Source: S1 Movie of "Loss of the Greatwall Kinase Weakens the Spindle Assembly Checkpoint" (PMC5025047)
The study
The authors made conditional Mastl knockout mice and isolated mouse embryonic fibroblasts (MEFs) from them. Adding 4-hydroxytamoxifen activates Cre and deletes Mastl (Mastl NULL). They ask what this kinase does in cell division.

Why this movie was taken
To follow living Mastl NULL cells, described in the caption as primary MEFs, without microtubule poisons. Cells were serum-starved, Mastl was deleted, and they were released into full medium to enter the cell cycle together. Green is most likely histone H2B-YFP, which marks chromosomes and nuclei; the caption does not name the marker. Single widefield panel with many cells; no control panel, printed clock or scale bar. The frame interval is unsure: 5 min in the figure legends, 10 min in the methods. The file has 164 frames but only about 35 distinct images, so many are repeats. The methods mention only immortalized cells for time-lapse.

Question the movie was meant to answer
How do the chromosomes and nuclei of cells lacking Mastl look and behave over time, during and after any division?

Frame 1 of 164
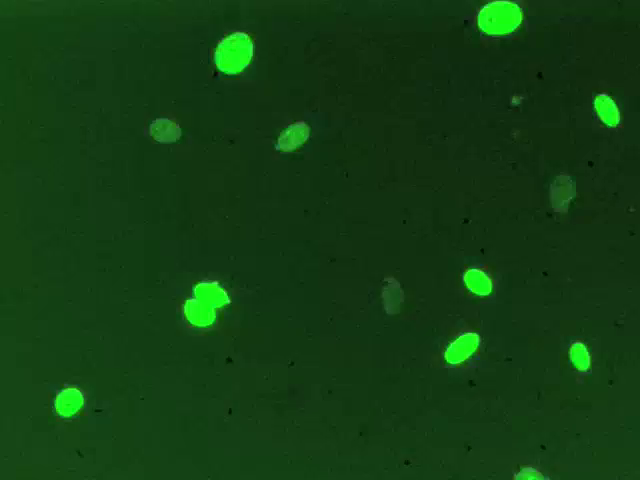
These fibroblasts are nearly all in interphase, their chromatin spread inside intact nuclei and marked by what is probably H2B-YFP. Most nuclei are smooth ovals, and none holds a condensed metaphase plate or a separating anaphase pair, which fits cells released from serum starvation that have not yet reached mitosis. Brightness differs widely between nuclei, probably because cells express different amounts of the reporter, so it cannot be read as DNA content. The dimmer nuclei show small brighter spots, possibly the heterochromatin clusters typical of mouse cells, while the brightest are saturated and hide their texture.

From other work, Cdk1–cyclin B drives mitotic entry by phosphorylating many proteins, and PP2A-B55 removes those phosphates. Mastl protects them: it phosphorylates ENSA and ARPP19, which then inhibit PP2A-B55 until mitotic exit. The movie asks whether chromosomes can condense, align, separate and return to normal nuclei without that brake on the phosphatase.

One cell, or two overlapping cells, already stands out: two broad chromatin masses press together, one with pointed corners. This could be a lobed nucleus, a binucleate cell left by an earlier failed division, or simply touching neighbours. A single frame cannot decide, nor show that Mastl loss caused it.

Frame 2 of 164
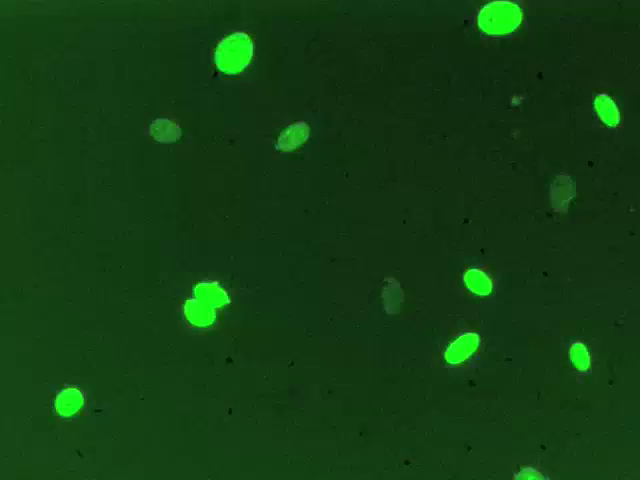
The cells have not visibly changed: every nucleus keeps its position, outline and texture, and none has begun to condense its chromatin or lose its smooth interphase border. The paired chromatin masses also stay pressed together with the same pointed corners, so this frame does not help decide between a lobed nucleus, a binucleate cell and touching neighbours.

This stillness says little about the cell cycle. Because many images in the file are repeats, this frame is probably a copy of the last one, with no biological time elapsed. Even a true 5 or 10 minute step could pass without visible change in interphase fibroblasts, which take many hours after serum release to copy their DNA and reach mitosis. The absence of mitosis here therefore cannot be read as an effect of losing Mastl.

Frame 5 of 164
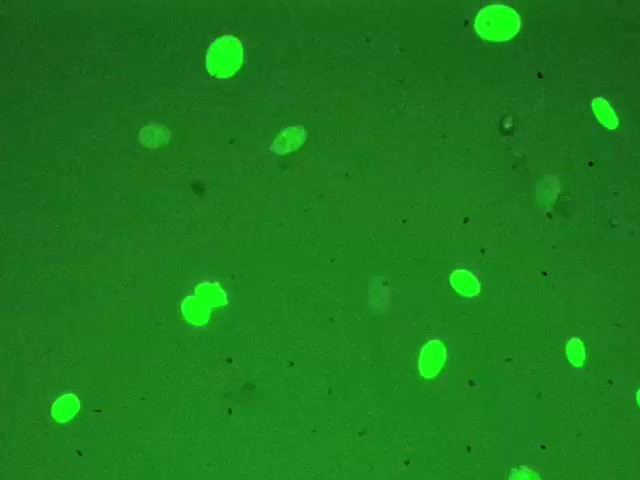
The fibroblasts are still in interphase, but they are alive and moving: their nuclei shift by different amounts, and one elongated nucleus travels furthest while its long axis swings from oblique to nearly upright. A stage shift could add a common displacement but could not produce these differences, so cell migration is the likely cause. In other migrating fibroblasts, actomyosin and microtubule motors, linked to the nuclear envelope by the LINC complex, pull and turn the nucleus; this movie does not show those parts.

No nucleus condenses its chromatin. The travelling one keeps a smooth border, so its turning is not a step into mitosis. The brighter background is an imaging change and does not report H2B-YFP expression.

The paired chromatin masses stay in contact, with the notch and pointed corners still visible. That persistence makes a chance crossing of two cells slightly less likely, but still leaves a lobed nucleus, a binucleate cell or close neighbours.

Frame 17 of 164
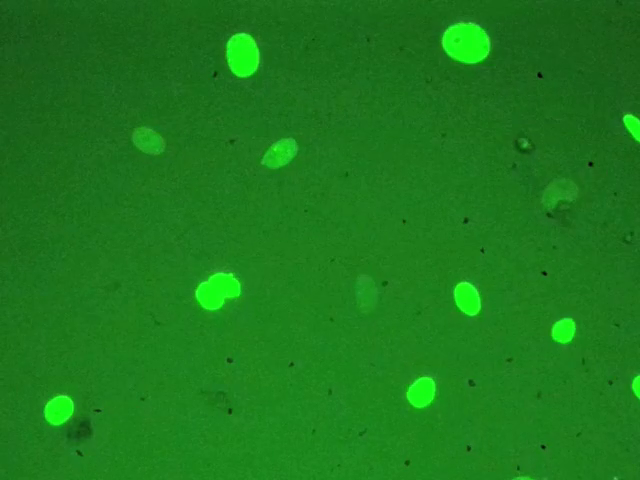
The fibroblasts keep migrating in interphase, and two of their nuclei become rounder without entering mitosis. Fixed specks on the optics or dish hold still while nuclei travel in different directions, so this is real cell movement. Two bright, elongated nuclei shorten toward circles. One also covers about a fifth less area, while the other keeps roughly the same area. A fibroblast that loosens its grip or retracts its tail probably relaxes the actin tension that flattens its nucleus. Early prophase is the alternative, but both borders stay smooth, and saturation would hide any early condensation.

The paired chromatin masses travel together, turning slightly; their notch becomes shallower and their corners less sharp. Shared movement favours one cell with a lobed nucleus or two nuclei, though adherent neighbours remain possible.

One dim nucleus now looks kidney-shaped, its hollow facing a dark perinuclear body, which may be indenting it or merely shading it. No cell has divided, so Mastl's mitotic role remains untested here.

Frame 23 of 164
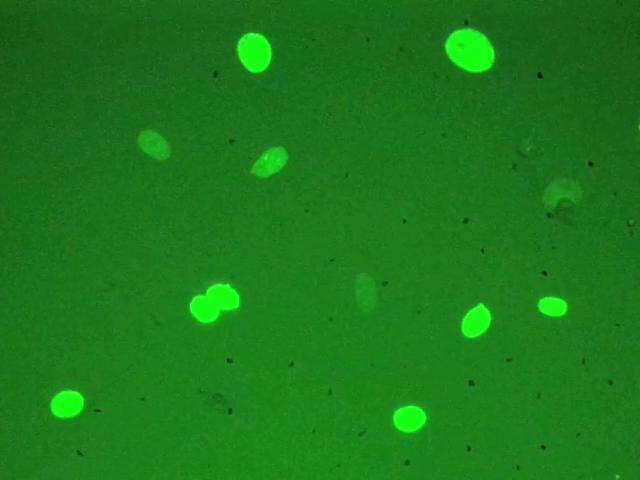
The fibroblasts remain in interphase and keep crawling, and forces within them are probably reshaping their nuclei. Of the two bright nuclei that had rounded up, one lengthens into an oval along a new axis, while the other stays nearly round and only turns; they travel in different directions. The renewed lengthening weakens early prophase as the reason for that nucleus's rounding and fits changing cell spread and actin tension, although saturation still hides chromatin texture.

One migrating nucleus swings its long axis and gains a small pointed tip. The cytoskeleton may be pulling on its envelope there, or chromatin may bulge through a weak spot in the lamina; a touching micronucleus would look similar.

The paired chromatin masses now form two rounded bodies with a deeper cleft, so the shallower notch seen earlier was temporary. Two nuclei pressed together, in one cell or in adherent neighbours, seem more likely, but a deeply lobed nucleus remains possible. Their separation is not anaphase: both were already broad, interphase-like masses at the start. No division is visible.

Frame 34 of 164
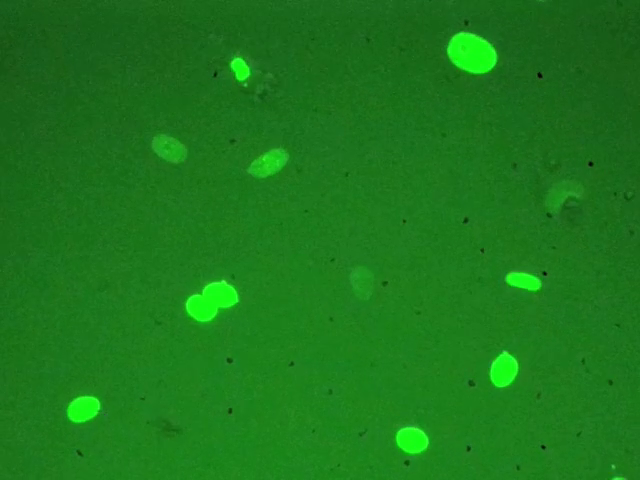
One fibroblast has probably entered mitosis, the first in this movie. Its broad oval nucleus shrinks to a smaller mass with a ragged edge, as expected when chromosomes condense and the nuclear envelope breaks down. The chromatin then becomes two compact lobes, still joined, with a tiny bright spot nearby. If these are separating chromosome sets, the joint could be a chromatin bridge or incomplete separation, and the spot a lagging chromosome or fragment. Without Mastl, active PP2A-B55 would probably strip Cdk1 phosphates early and could cause such faults. No clear metaphase plate is seen, but sparse sampling could miss one. Apoptotic condensation could look similar; two re-forming nuclei would favour division.

The other cells remain in interphase and keep migrating. One moving nucleus grows longer and narrower, probably under cytoskeletal tension. The pointed nucleus keeps its tip while travelling, and the paired masses stay in contact.

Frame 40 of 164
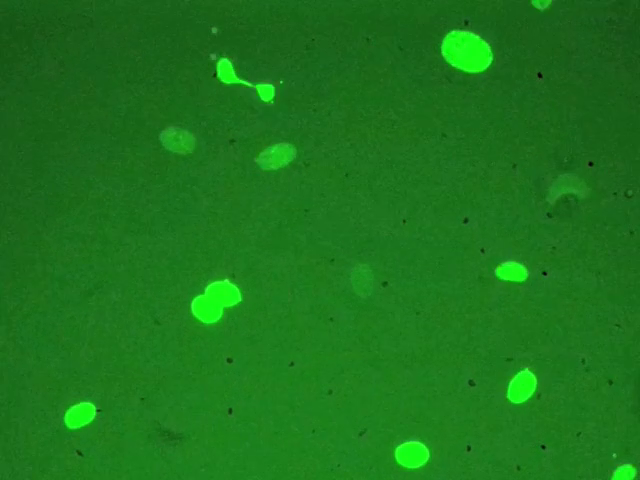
The dividing fibroblast has pulled its chromatin into two masses but has not fully separated them: a continuous thread of chromatin still joins them. This strongly favours division with a chromatin bridge over the apoptotic condensation considered earlier. Each mass tapers into the thread like a teardrop, so the bridge is probably under tension, from the spindle or from daughter cells crawling apart. The masses look unequal in size, which may mean uneven segregation, though orientation and saturation could mislead. Tiny spots beside the smaller one may be chromosome fragments or micronuclei.

Without Mastl, early loss of Cdk1 phosphates probably starts anaphase or mitotic exit before sister DNAs are fully resolved and chromosomes fully aligned. Replication damage or fused telomeres could also leave bridges. The marker does not show whether cytokinesis has occurred.

The other fibroblasts stay in interphase; the narrow nucleus becomes shorter and broader again, so its elongation was reversible.

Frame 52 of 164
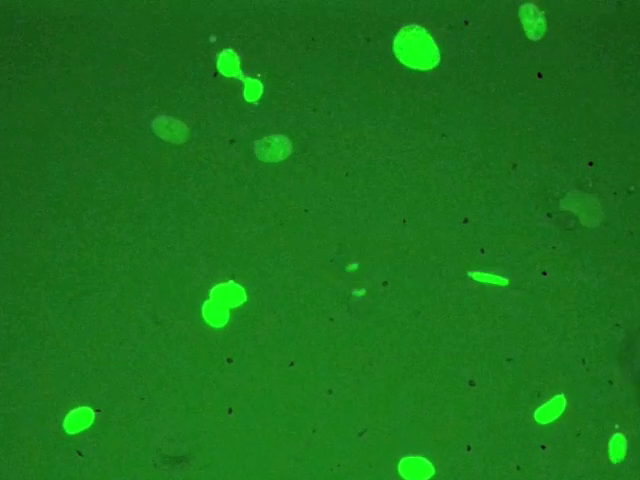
A second fibroblast divides, and it separates its chromosomes far more cleanly than the first. Its dim oval nucleus condenses into a small ragged ring, probably a prometaphase rosette seen along the spindle axis, then splits into two compact, roughly parallel chromatin bars. Condensation concentrates the histone marker, so the brightening need not mean more expression. No bridge is visible between the bars, although a thin one could be lost in this weak signal. If Mastl is absent here, bridging is not an inevitable result; incomplete deletion or residual protein could also explain it.

In the first dividing cell, the chromatin masses round up and enlarge, probably as nuclei re-form and decondense. They move closer, and their thread shortens but stays unbroken, its thinnest point growing brighter, which suggests less tension. Their sizes now match better, weakening the earlier hint of uneven segregation.

The travelling nucleus narrows into a rod again, much longer than the second cell's chromosome bars. Its earlier reversible stretching favours cytoskeletal squeezing over a metaphase plate.

Another fibroblast crawls into view with a small round spot keeping close beside its interphase nucleus. This is probably a micronucleus from a division before or outside the filming, so small fragments are not limited to the divisions seen here.

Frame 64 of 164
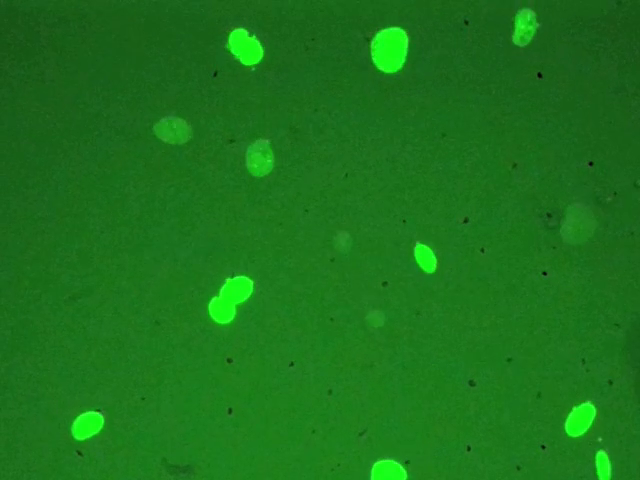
The second dividing fibroblast completes chromosome separation and re-forms two daughter nuclei. Its compact bars become round, dim bodies roughly three times farther apart, with no visible bridge or fragments. Their fading mostly reflects the histone marker spreading out as chromatin decondenses, not DNA loss. The wide gap suggests the daughter cells are crawling apart, although the marker cannot show cytokinesis.

The first dividing cell does the opposite: its two chromatin masses come back together until only a shallow notch divides them, with tiny spots still alongside. A bridge caught in the cleavage plane probably made the furrow regress, leaving one cell with a bilobed nucleus or two touching nuclei; overlapping daughters still joined by the bridge are the alternative. The older paired masses look similar, so they could have arisen this way, but their origin was not seen.

The rod-shaped nucleus broadens to a pointed oval as it migrates, supporting cytoskeletal squeezing. The kidney-shaped nucleus rounds up, so its hollow was temporary.

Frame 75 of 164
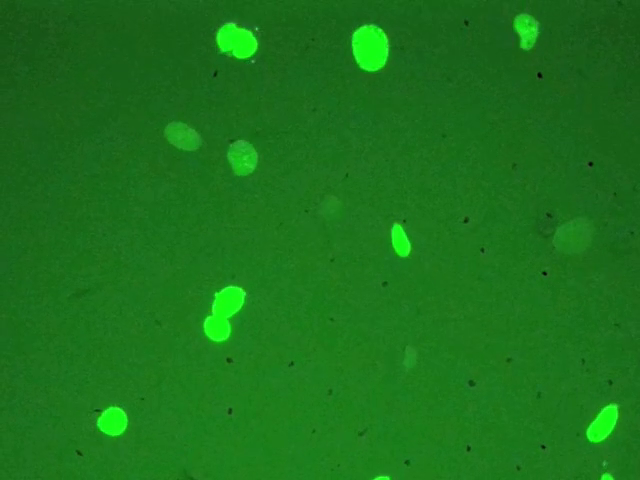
The two daughters of the second division crawl apart as separate cells: their nuclei are now about twice as far apart and moving in opposite directions. With no chromatin visible between them, cytokinesis has very probably succeeded, although their weak signal could hide a thin thread. One nucleus spreads and fades, fitting continued decondensation; the other lengthens, probably as its cell flattens and pulls on it.

The first dividing cell keeps its two chromatin masses together. They turn and travel as a unit, their notch reopens somewhat, and tiny spots stay beside them, probably micronuclei or chromosome fragments. This favours a failed division leaving one binucleate or bilobed cell, but bridged daughters are not excluded.

The older pair narrows to a thin waist between rounder bodies, making two touching nuclei likelier than one lobed nucleus. The other cells stay in interphase; one nucleus rounds up without clear condensation, and another becomes indented and tapered, probably under cytoskeletal force. No new mitosis is visible.

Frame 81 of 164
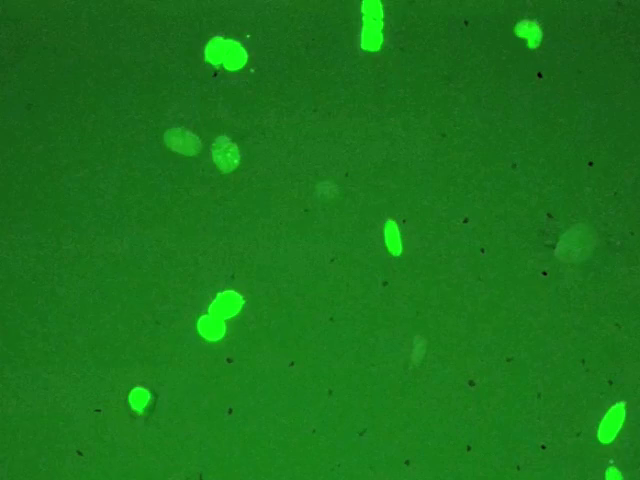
Two more fibroblasts may be entering mitosis, though neither shows a definite mitotic figure. The nucleus noted as rounding up without condensing now loses nearly two fifths of its area and gains a small point, inside a faint round outline that is probably the cell body rounding up. That fits chromosome condensation in prometaphase; early apoptosis is the alternative, and separating chromosome sets would decide.

The large oval nucleus, whose edge was already slightly rough, becomes a narrow, blocky column with cross-grooves. It could be a broad metaphase plate seen edge-on, but it is very long and partly out of view, so a squeezed, folded or lobed interphase nucleus is equally possible.

The first dividing cell keeps its two masses pressed together, with tiny spots still nearby, so it shows no sign of completing separation. The second cell's daughters drift slightly farther apart. The nucleus at upper right bends into a hook, probably indented by cytoskeletal force, and one dim nucleus shows sharper bright spots, probably heterochromatin coming into focus, though early condensation is possible.

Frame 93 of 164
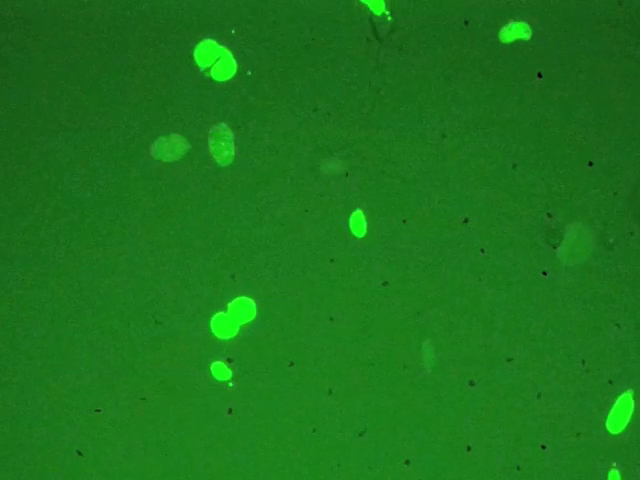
The compact fibroblast suspected of entering mitosis condenses further, to about half its earlier chromatin area, inside a rounded cell outline, and then starts to enlarge without dividing: its chromatin stays one mass, with no second chromosome set nearby. While compact it moves or rolls far toward the older pair, and its small point becomes a protrusion and then a separate bright spot beside a smoother, slightly notched body. It probably shed a micronucleus or fragment while leaving mitosis without separating its chromosomes; early apoptosis or an interphase nucleus that buds is also possible.

The blocky nucleus moves almost wholly out of view, and only a tapered tip with small spots beside it is seen. The spots were absent when this nucleus was a smooth oval, so they are probably chromosome fragments or micronuclei, which leans toward a faulty mitosis. Thin dark processes next to it suggest a spread rather than rounded cell, so it may have left mitosis again or never entered it.

The first dividing cell's masses remain together, but a sharp cleft now separates them over part of their contact, favouring two closely pressed nuclei over one bilobed nucleus. The older pair also stays joined. The second cell's daughters continue to separate, and the spotted nucleus stays in interphase, weakening the suggestion of early condensation.

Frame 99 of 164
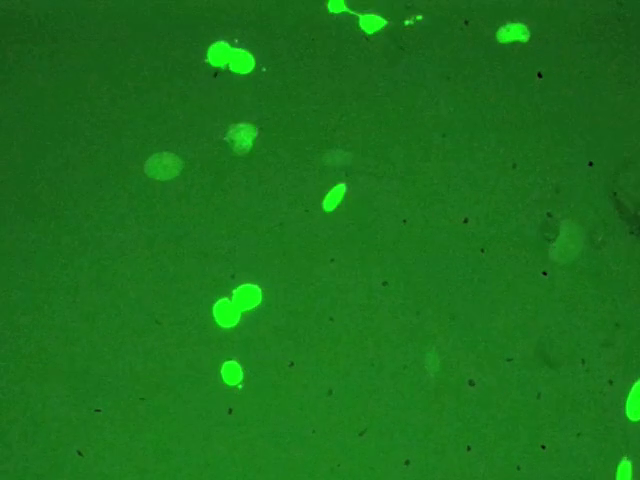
A third fibroblast now shows chromatin that has not fully separated: at the upper edge, two masses taper into a taut thread, with a row of small fragments nearby. This resembles the first division's bridge, so the blocky nucleus that drifted out of view probably did enter mitosis. Its segregation was out of view, so a stretched, lobed interphase nucleus remains possible. The fragments are probably micronuclei or chromosome pieces left outside the main masses. In other work, Mastl NULL MEFs have more broken chromosomes, and pieces without a centromere stay off the spindle and probably become micronuclei (PMC7605441), so DNA breaks as well as a too-early exit could produce this picture.

The compact nucleus enlarges and becomes rounder, with its small bright spot still beside it. This favours chromatin decondensing after an undivided mitotic exit, or an interphase nucleus that budded, over apoptosis.

The spotted nucleus becomes shorter and irregular with a streaky, brighter centre; it may be condensing after all, or simply crumpling.

The first dividing cell's masses and the older pair remain joined, while the second cell's daughters continue to separate.

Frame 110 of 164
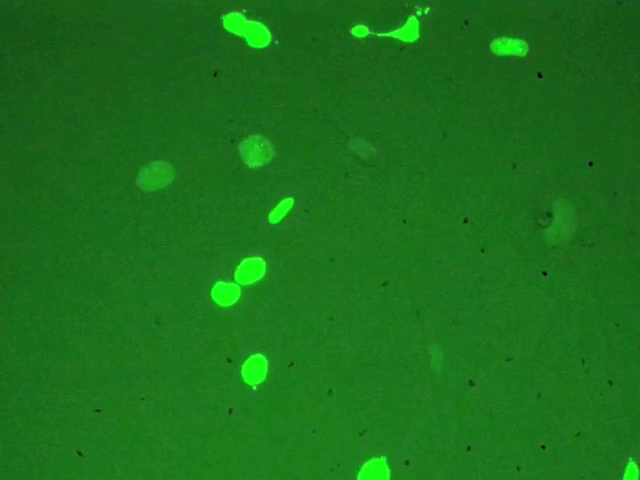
The third fibroblast still has its chromatin bridge, which lengthens under tension and then shortens, becoming very thin beside the smaller mass. That mass, now in full view, is a small oval, while the larger one, more than twice its area, is pulled into a triangle. The bridge may be close to breaking there, but a fine strand could be too dim to see. The clear size difference suggests uneven chromosome segregation, although the smaller body could also be a lobe drawn from an interphase nucleus. Fragments still lie nearby.

The older pair separates until its bodies barely touch, one hollowed where it faces the other. This rules against a single lobed nucleus, but not a binucleate cell or two neighbouring cells.

The compact nucleus enlarges further and keeps its spot, fitting continued decondensation or flattening as its cell spreads. The spotted nucleus becomes rounder and broader, so crumpling now explains its earlier shape better than condensation. The first dividing cell's masses stay joined across a waist about three quarters of their width while the pair lengthens, after what was probably a failed division.

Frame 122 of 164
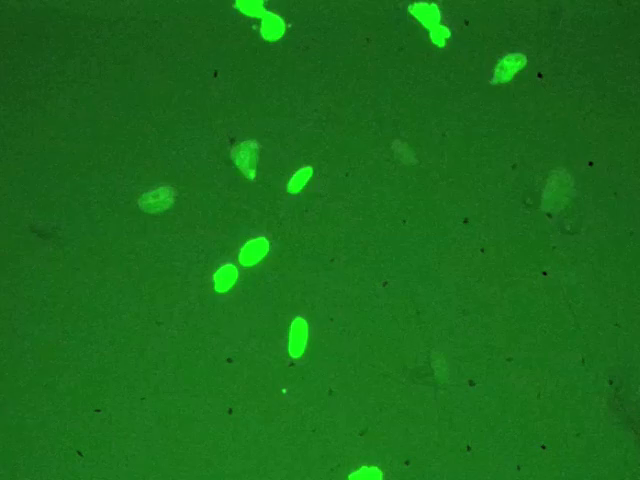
The third fibroblast fails to keep its chromatin masses apart: the long bridge disappears as a thread, and the chromatin comes together into one larger and one smaller, lobed body in contact. Which of these was the earlier small oval cannot be told between the sampled images. The bridge probably recoiled, or its cell's furrow regressed, a known outcome of unresolved chromatin bridges (PMC8699595). A thin link could be hidden by saturation, and a lobed interphase nucleus losing tension would look similar.

The older pair now shows a narrow gap, confirming two separate nuclei, though one binucleate cell or two neighbours remain possible. The first dividing cell's masses, partly out of view, are joined only at a narrow waist, with spots on both sides.

The compact nucleus lengthens and moves away, leaving its small spot about three times farther behind. The spot still drifts in the same general direction, so it is probably a micronucleus trailing inside the migrating cell, though shed debris is possible.

The spotted nucleus tapers to a bright tip, probably under cytoskeletal pulling. No new mitosis is visible.

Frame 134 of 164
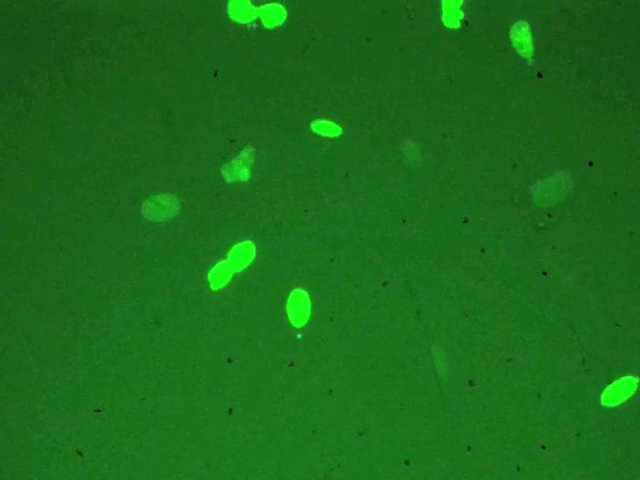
The fibroblast with the trailing spot first leaves it still farther behind, then draws it back in: over the interval the spot travels about twice as far as the nucleus and ends close behind it, while the nucleus shortens and broadens. That strongly favours a micronucleus carried inside the same cell, probably as its tail retracts, over the shed debris I left open. The main nucleus has now regrown to at least the area it had before it condensed, as expected if its chromosomes were never shared between daughters, although flattening would also enlarge it.

The older pair closes its gap and presses together along a broad face again. This repeated parting and return fits two nuclei moving within one binucleate cell, although two adherent neighbours could behave similarly.

The first and third fibroblasts also keep their chromatin masses joined, the first at a narrow waist with spots alongside, the third partly out of view. Neither recovers two separate nuclei, as expected after failed division.

The spotted nucleus folds into several lobes as its bright tip shortens. Its area and average brightness barely change, so its chromatin is not yet condensed; cytoskeletal deformation or a weakened lamina would explain the folding, and preparation for mitosis is possible but not shown. Another fibroblast migrates quickly, its nucleus shortening and then lengthening along a new axis. No definite mitosis is visible.

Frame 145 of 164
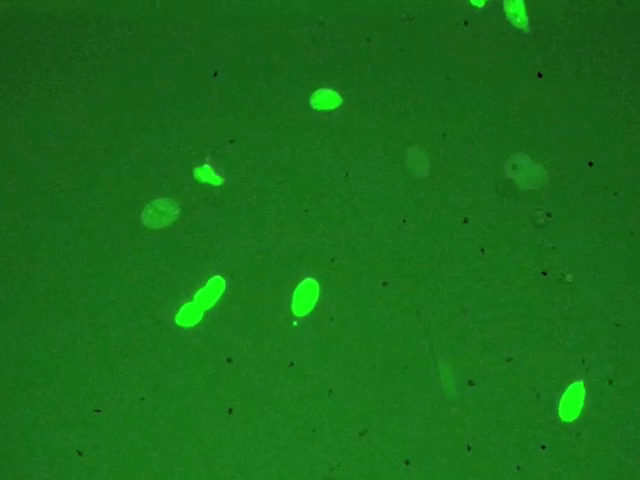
The folded, lobed fibroblast nucleus abruptly collapses into a dense, angular chromatin mass, about a third smaller in area and clearly brighter. It changes little at first, apart from a growing bright patch along one side, and the collapse comes late. This could be chromosome condensation after envelope breakdown, although it compacts less than the first dividing cell, which lost more than half its area. The mass is lopsided, with a faint wisp beside it, rather than a tidy plate. Without Mastl, active PP2A-B55 could disturb alignment, but apoptotic condensation looks the same here; separating chromosome sets or fragmentation would decide.

The older pair travels together, still pressed in contact, while one nucleus narrows and gains a shallow waist. That further supports a single binucleate cell. The micronucleus swings round close behind its turning nucleus, as expected inside one cell.

The first fibroblast leaves the field and the third nearly does, both still unseparated when last clearly seen. The remaining nuclei stay in interphase, moving and changing shape.

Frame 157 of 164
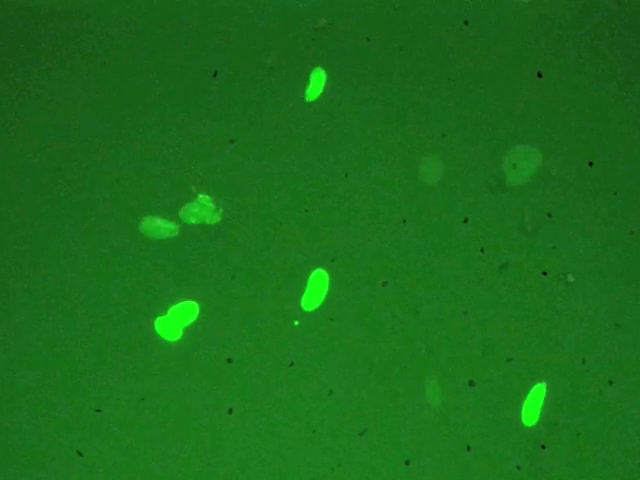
The fibroblast with the collapsed chromatin appears to leave mitosis without dividing: its dense mass quickly loosens into a dimmer, ragged nucleus, reaching about 1.7 times the collapsed area and so slightly more than its size before the collapse. No second chromosome set moves away, while lobes and small fragments cling to its edge. Such reopening is unlike apoptosis, where chromatin normally stays condensed and breaks up, so I now favour failed mitosis. Without Mastl, unrestrained PP2A-B55 probably strips Cdk1 phosphates early, letting chromosomes decondense and envelopes re-form around scattered or unresolved chromatin. In the paper's companion movie of immortalized Mastl NULL MEFs, sampled far more finely, condensed chromosomes also reopen as one lobed nucleus, sometimes after a plate or a brief split. No aligned plate or anaphase was captured here, so such a brief attempt could have been missed, and a crumpled interphase nucleus that relaxed remains possible.

The older pair shortens and bends at its junction while still in contact, and its slender nucleus loses its waist, so that shape was temporary. The micronucleus stays nearly still as its main nucleus moves ahead and lengthens, reopening their gap. The third fibroblast leaves the field with its outcome unresolved. The others remain in interphase, several narrowing as they move.

